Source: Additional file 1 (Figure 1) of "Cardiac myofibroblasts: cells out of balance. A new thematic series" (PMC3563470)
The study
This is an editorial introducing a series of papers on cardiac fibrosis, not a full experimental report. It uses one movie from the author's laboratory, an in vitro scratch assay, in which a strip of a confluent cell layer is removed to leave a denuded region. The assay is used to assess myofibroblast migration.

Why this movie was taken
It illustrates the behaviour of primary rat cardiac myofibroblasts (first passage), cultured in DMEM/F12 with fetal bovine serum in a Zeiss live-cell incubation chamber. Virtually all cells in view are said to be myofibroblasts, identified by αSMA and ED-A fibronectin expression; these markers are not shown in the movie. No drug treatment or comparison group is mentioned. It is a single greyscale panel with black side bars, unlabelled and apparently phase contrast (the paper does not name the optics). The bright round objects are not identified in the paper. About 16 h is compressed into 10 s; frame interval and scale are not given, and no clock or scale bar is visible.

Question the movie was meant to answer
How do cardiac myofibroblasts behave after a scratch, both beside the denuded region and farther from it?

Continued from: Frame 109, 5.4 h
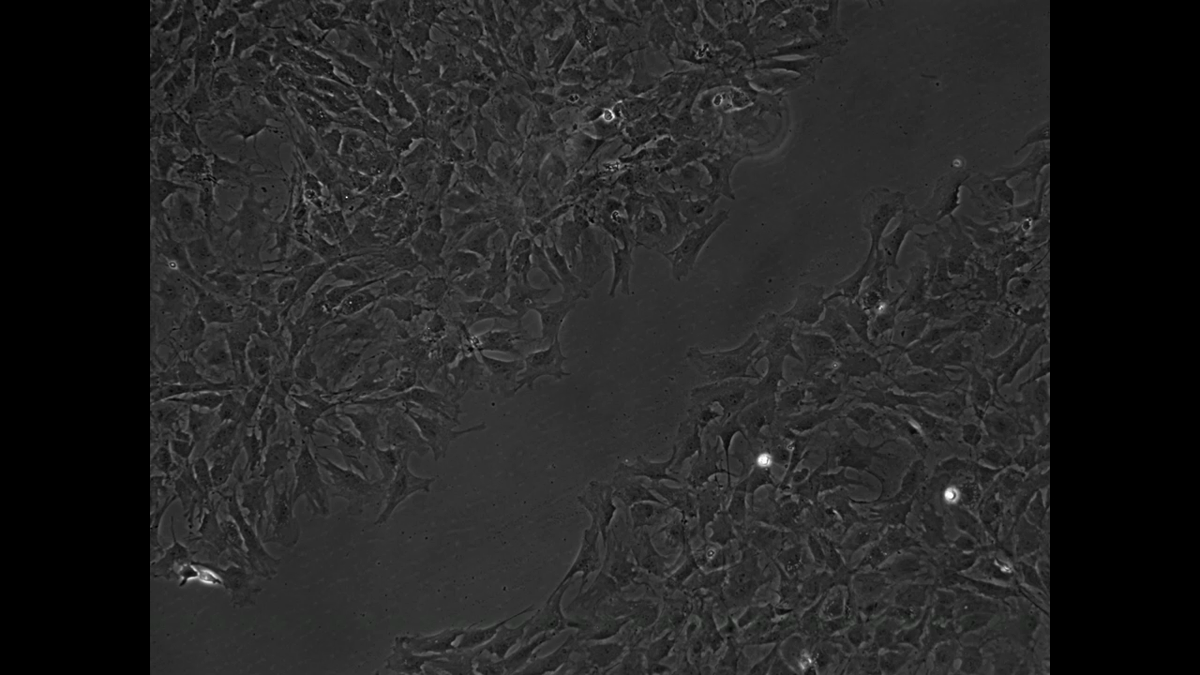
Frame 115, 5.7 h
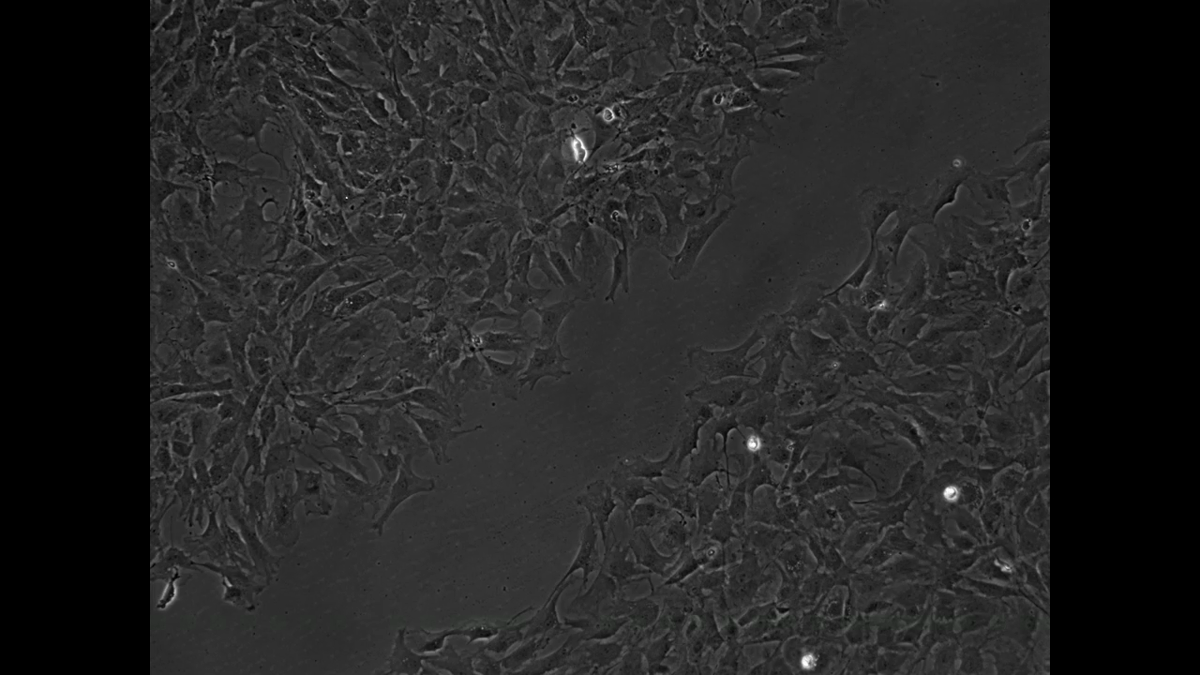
Division at the wound edge now looks much more convincing. At the lower-left end of the upper margin, the elongated bright body and its dark neighbour have become two separate, angular cells with a clear space between them, as expected if daughters re-attach and crawl apart after cytokinesis. Deeper in the upper sheet, a flat cell has given way to a bright, elongated, lobed body, probably another division, though abrupt contraction is possible.

At the edges, protrusion and contraction run side by side. A pronged upper-edge cell narrows as its tip reaches slightly farther into the gap, probably because myosin II draws in its sides while front adhesions hold. Opposite, a lower-edge cell has tightened into a dark spindle with a thin tail along the margin. Over this short interval the gap narrows only slightly.

The bright cell near the bottom of the lower sheet is fully round again after dimming at 5.4 h, and another compact bright cell shifts without spreading. Both are more consistent with weak attachment than with new mitotic rounding. Deeper cells still show no collective drift.

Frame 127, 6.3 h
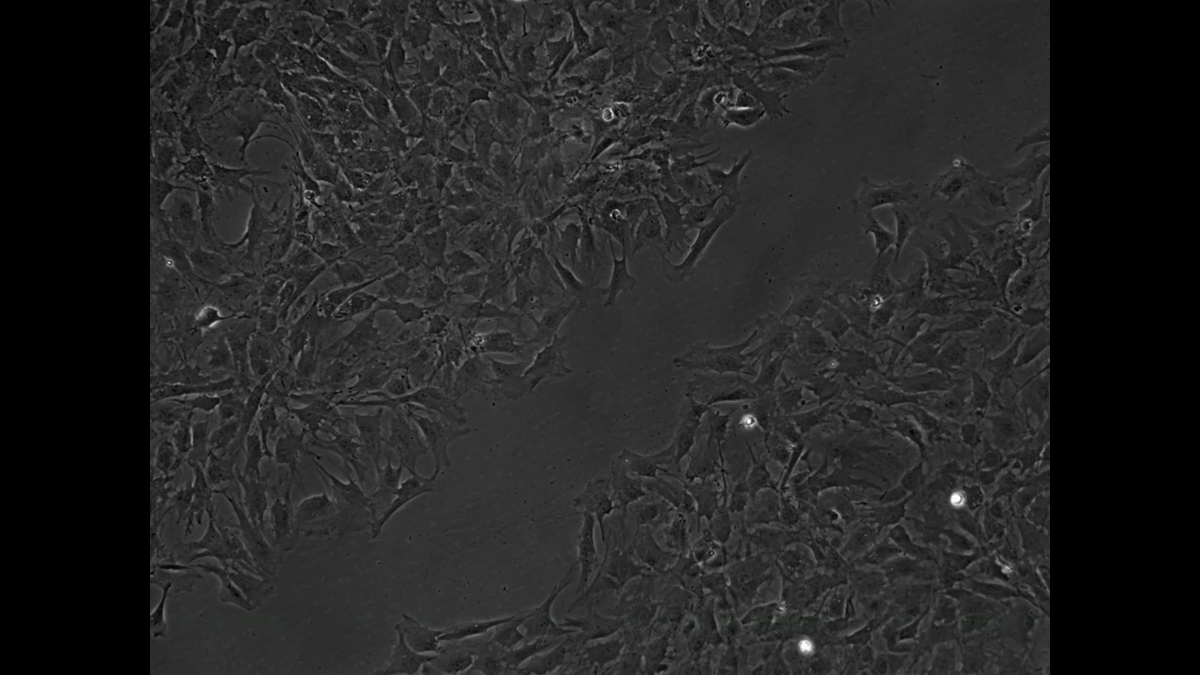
The edge myofibroblasts are releasing old attachments, so some progress now depends on rear detachment. On the lower margin, a cell with a long tail lying along the edge lost that tail by 6.0 h and pulled into two compact dark bodies, which then flattened into a broad cell and a small angular one. This probably reflects adhesion turnover and myosin II recoil in two overlapping cells; there was no bright rounding to suggest division. Nearby, another leading tip creeps slightly farther into the gap. The upper margin extends one new pointed process while a neighbouring cell narrows, so closure remains piecemeal.

The lobed bright body deep in the upper sheet had flattened by 6.0 h, compatible with cytokinesis, but separate daughters are not clear. The likely daughters at the lower-left wound edge have thinned and stay apart, strengthening that case. Two more upper-sheet cells, one at the margin, have newly thickened, perhaps to divide or contract. Also in that sheet, a smooth-edged opening has widened, probably under cell tension, without collective drift.

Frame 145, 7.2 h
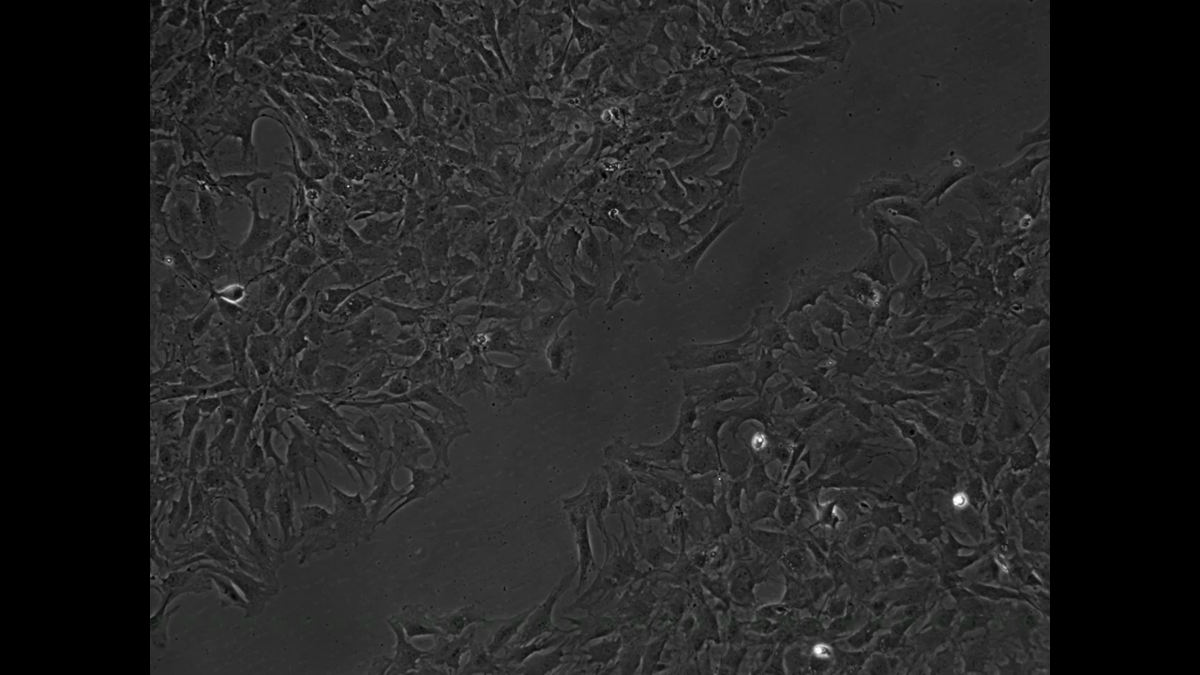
Division at the wound edge is now well supported a second time. The margin cell that had newly thickened in the upper sheet became a bright, two-lobed body by 6.6 h, then two joined angular cells with concave borders by 6.9 h, and has now flattened, the sequence expected of cytokinesis and daughter re-spreading.

Rear release again frees a leading cell. Further along the upper margin, one cell's tail thinned at 6.6 h and was gone by 6.9 h; its body stayed forward and then broadened, probably because rear adhesions failed under myosin tension while front ones held. A neighbour, however, has narrowed from a fan, and a spindle cell still lies along the edge. Such local steps add up: the open area is now about half of what it was at the start.

The bright cell near the bottom of the lower sheet stays round and drifts slightly. A similar unspread bright cell has been there since the start, so this is probably a loosely attached or dying cell rather than one in ordinary mitosis. Deep in each sheet another cell has brightened, perhaps to divide or contract, without collective drift.

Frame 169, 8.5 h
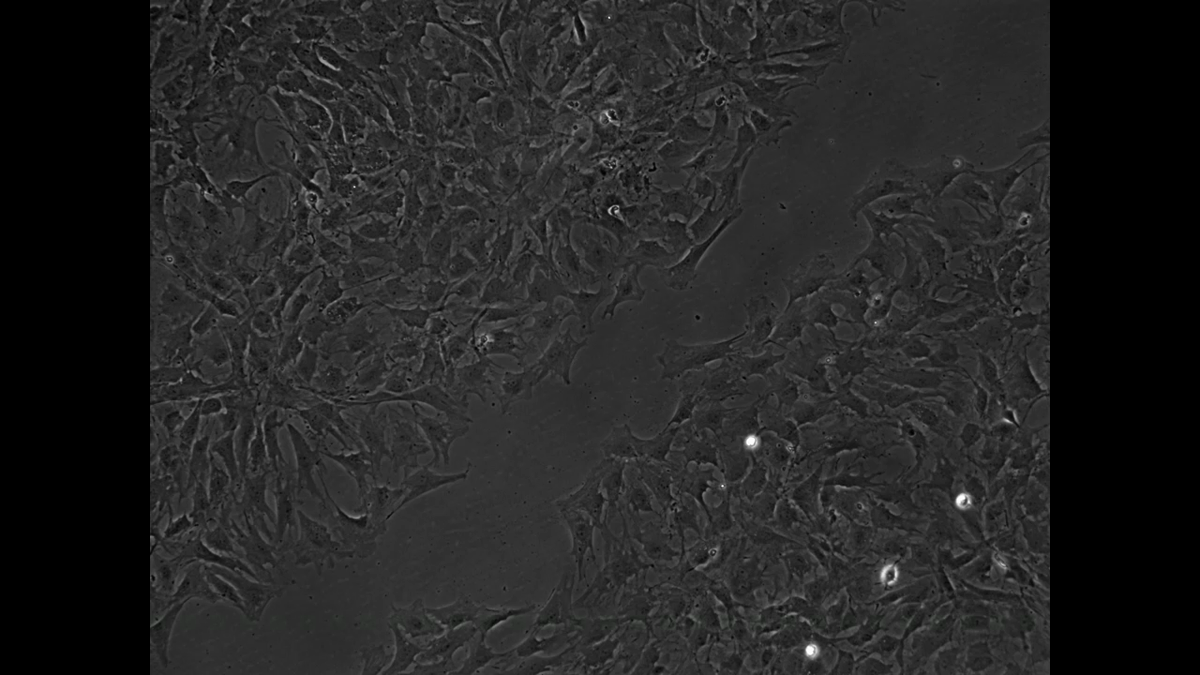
Proliferation continues deep in the sheet, now with a reasonably clear time course. In the lower sheet, a flat cell thickened by 7.6 h, was a smooth bright oval by 7.8 h, became paired angular bodies by about 8.2 h and was flattening by 8.5 h. That fits mitotic rounding, in which focal adhesions are largely taken apart (PMC9106588), then cytokinesis and daughter re-spreading within about an hour. Another cell in that sheet has just rounded into a similar oval. The three compact bright cells remain unspread; probably the same three have been there since the start, so weak attachment, arrest or death is more likely than ordinary mitosis.

At the wound, an upper-margin cell stretches a tapered body farther into the gap, and another broadens from a narrow shape into an angular one. Opposite, a leading cell splays its front over a narrowing rear. In the upper sheet, one of the smooth openings has largely filled, so cell tension there was reversible. The gap keeps closing steadily, from about half to about 44% of its starting area, while cells deep in the sheets show no collective drift.

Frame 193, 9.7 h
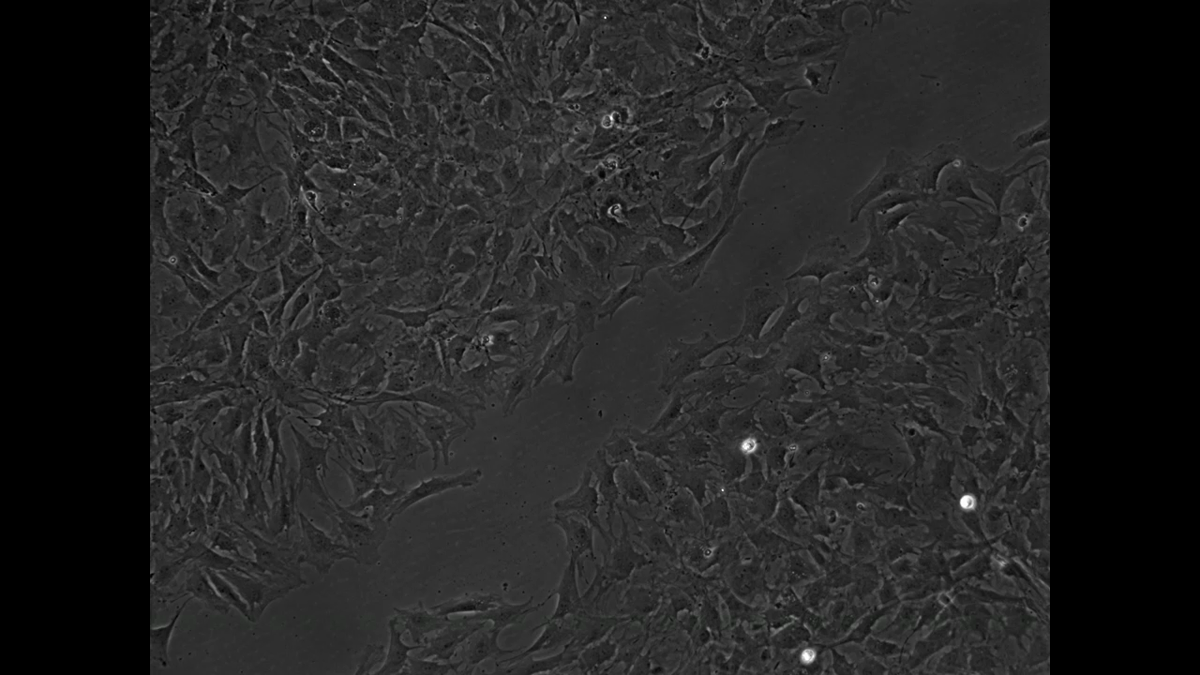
The lower-sheet cell that had just rounded into a bright oval now appears to have divided. Its body split into bright lobes by 8.8 h and had largely flattened by 9.1 h, consistent with an actomyosin ring cleaving the cell and integrin adhesions then re-forming. From oval to spread took little more than half an hour, though the daughters cannot be followed confidently among their neighbours. The three compact bright cells remain unspread, as they have since early in the recording, further weakening ordinary mitosis as their explanation.

At the wound, the likely daughter region on the upper margin sends one cell farther into the gap as a thicker, elongated arm. Another upper-edge cell loses its sharp taper and settles along the margin. The splayed leading cell opposite holds its front in place while its rear broadens against its neighbours, so it comes to lie more along the edge. Slits have opened behind the lower edge, probably where contractile neighbours pull apart. Individual cells still hesitate or turn along the margin, but the balance favours advance: the open area has fallen to about 40% of its starting value. Cells deep in the sheets show no collective drift.

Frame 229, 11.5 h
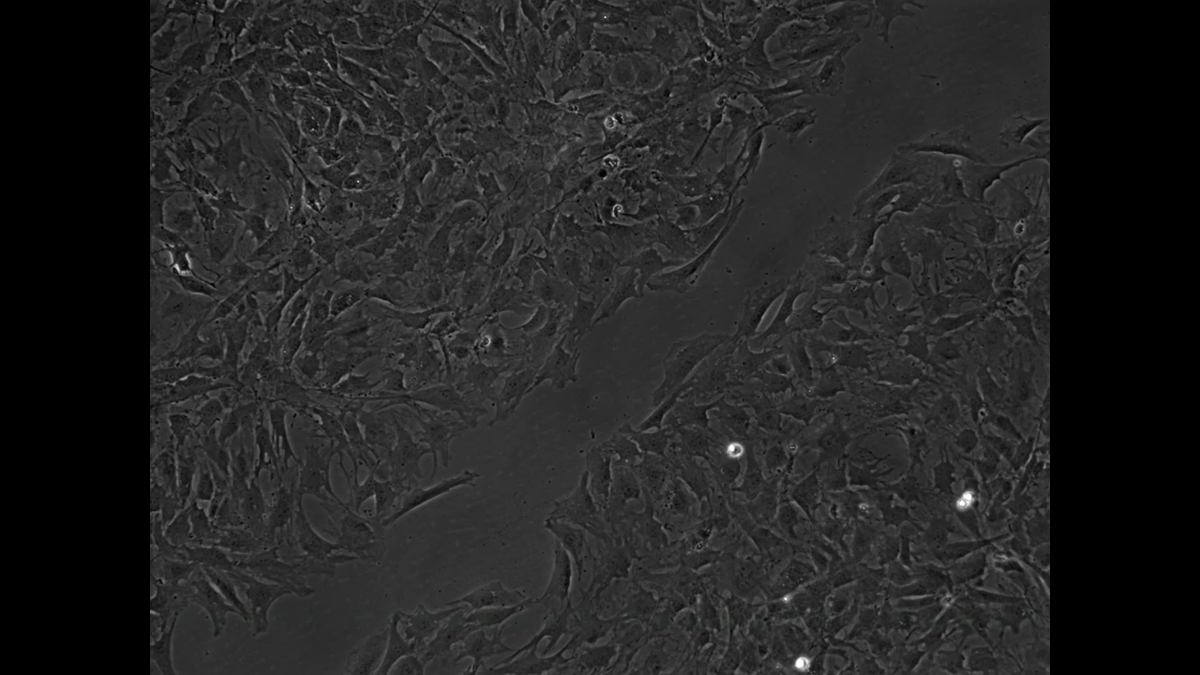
The edge myofibroblasts are turning along the wound, and closure is slowing. Several leading cells on both margins have thinned into dark spindles or taut, curved arms lying along the edge, and the elongated upper-margin cell narrows to a smooth spindle without advancing its tip. Myosin II tension between fixed adhesions is probably stronger than protrusion there, although one lower-edge cell still spreads a broad lamella. The gap shrinks only from about 40% to 35% of its starting area in nearly 2 h. The slit behind the lower edge nearly closed by 10.3 h and then reopened, so neighbour contacts remain reversible.

Behind the lower edge, a cell was a bright, two-lobed body at 10.6 h, still anchored by branching fibres, and had largely flattened by 11.2 h, consistent with another cytokinesis. One of the compact bright cells also became two-lobed, by 10.3 h, but neither lobe has spread since. This may be a delayed division whose daughters adhere poorly, or fragmentation in death. Deep in the upper sheet, a cell has newly brightened with fibres attached, perhaps to divide.

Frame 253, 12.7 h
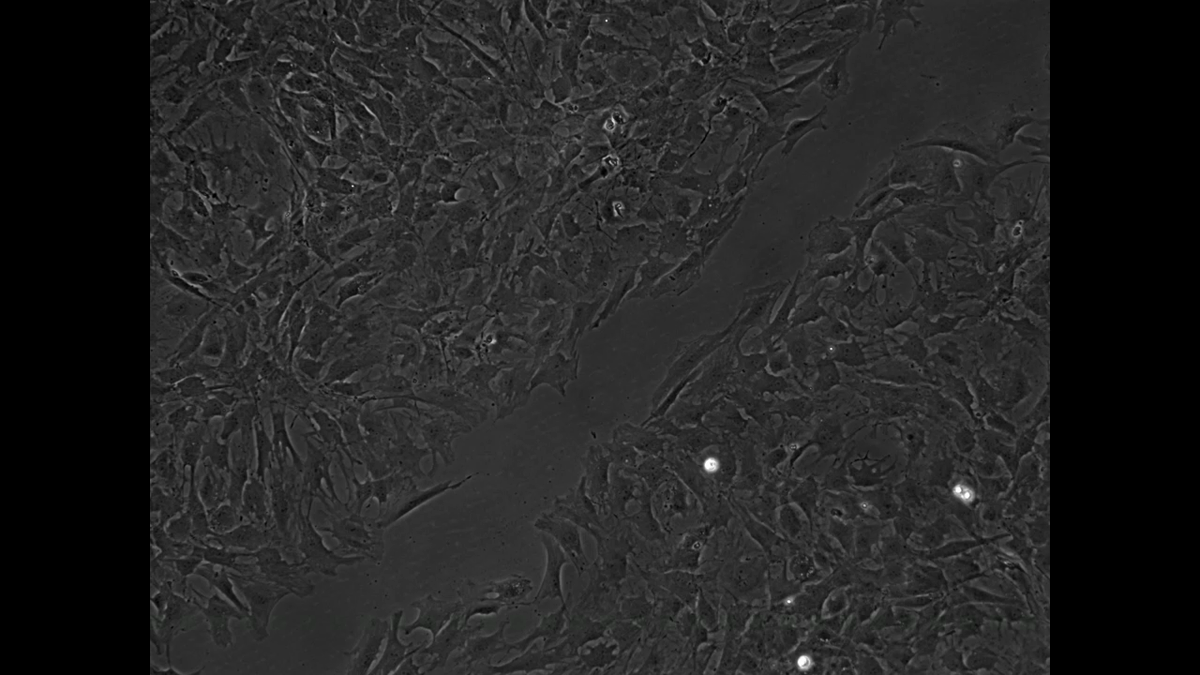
The edge myofibroblasts are now redistributing tension along the margin more than advancing. On the upper edge, the long curved spindle that lay along the gap shortened and flattened back against the sheet by 12.1–12.5 h, while a neighbouring taut arm became an angular cell with a short projection into the gap. The isolated-looking spindle farther along thins at its front to a thread, probably because its body contracts while one distal adhesion still holds. Opposite, the broad lamella draws into narrow cells parallel to the wound, and the slit behind it partly closes again. The gap narrows little.

In the upper sheet, the bright, fibre-anchored cell had flattened by 11.9 h; division fits, but no separate daughters are clear, so contraction remains possible.

The two-lobed bright body turns as a joined pair without spreading, and another compact cell stays round while drifting toward the wound over stationary neighbours. Both favour weak attachment, with death possible, over productive division. Deeper cells still show no collective drift.

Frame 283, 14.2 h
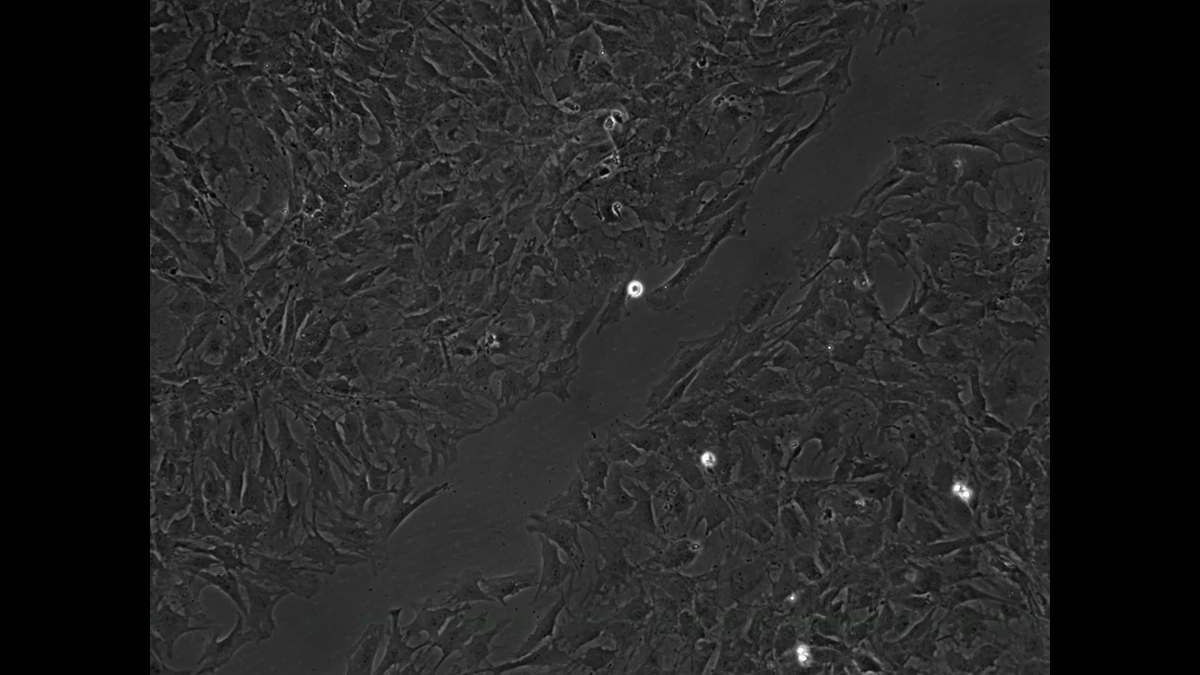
Myofibroblast division continues right beside the wound. Just behind the lower margin, a flat cell thickened by 13.0 h, became a bright, lobed body with processes by 13.3 h, and by 13.6 h had separated into two parts that then flattened on opposite sides of a smooth opening. That fits cytokinesis with daughters crawling apart, while tension from neighbours probably helps hold the space open. On the upper margin, a spindle-shaped edge cell shortened and brightened at 13.9 h and is now smoothly round, probably entering mitosis, though detachment is possible.

The lowest compact cell, unspread throughout and irregular for a time around 10–12 h, became clearly lobed by 13.9 h. This may be late, faulty cleavage or death-related blebbing. The other two-lobed body remains a joined pair without spreading, which leaves the same two readings open.

The threadlike tip of the isolated-looking spindle has shortened, probably as its distal adhesion weakened, and its body has broadened. Other edge cells lengthen along the margin, yet the gap still closes, from about a third to little more than a quarter of its starting area. Deeper cells show no collective drift.

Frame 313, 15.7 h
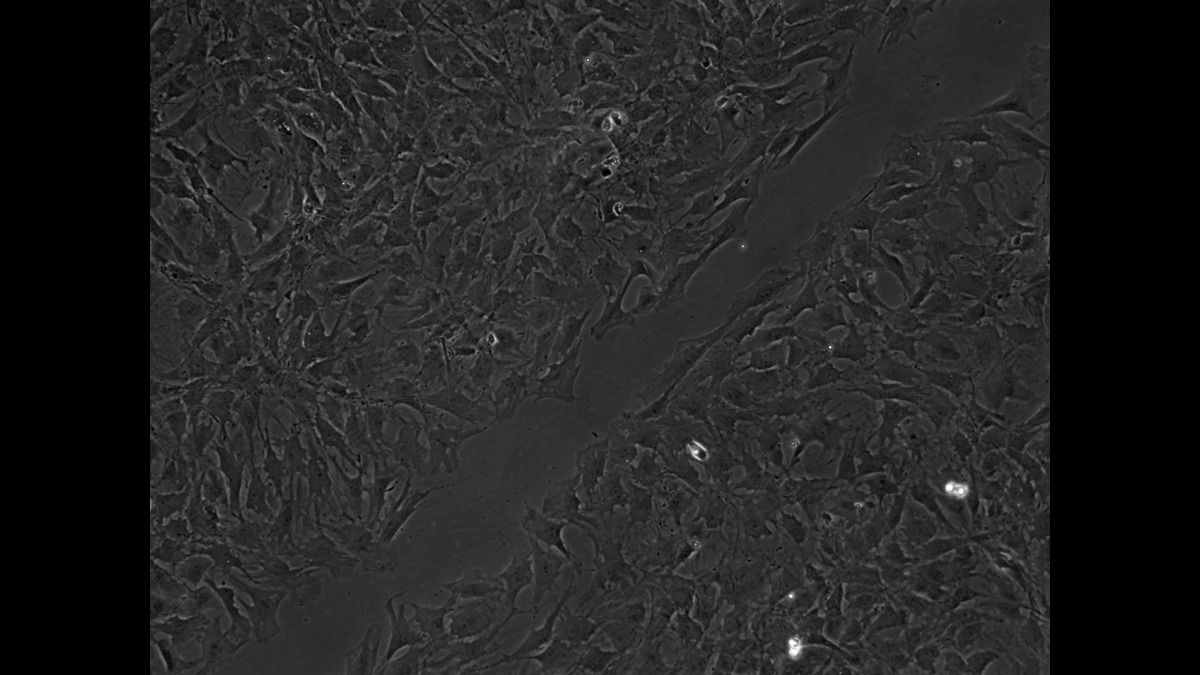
The upper-edge myofibroblast that had rounded up has divided beside the wound, so mitosis rather than detachment explains its shape. It became a bright, elongated, lobed body by 14.7 h and two joined, dark angular bodies by 15.2 h, and has now flattened into thin arms around a smooth opening. Cytokinesis followed by integrin re-adhesion would produce this within about an hour, with the daughters staying at the margin.

The compact cell near the lower edge, long unspread, has changed from round to lens-shaped while drifting slightly toward the wound. It may at last be attaching or contracting, which weakens death as its explanation; the other two bright bodies stay lobed and unspread.

Lower-edge cells flatten and join into long arrays parallel to the gap, and an opening behind them has shrunk. After nearly 16 h the wound remains open: protrusion and division continue, but strong adhesion and myosin II tension probably limit net advance. Deeper cells divide and change shape without collective drift.

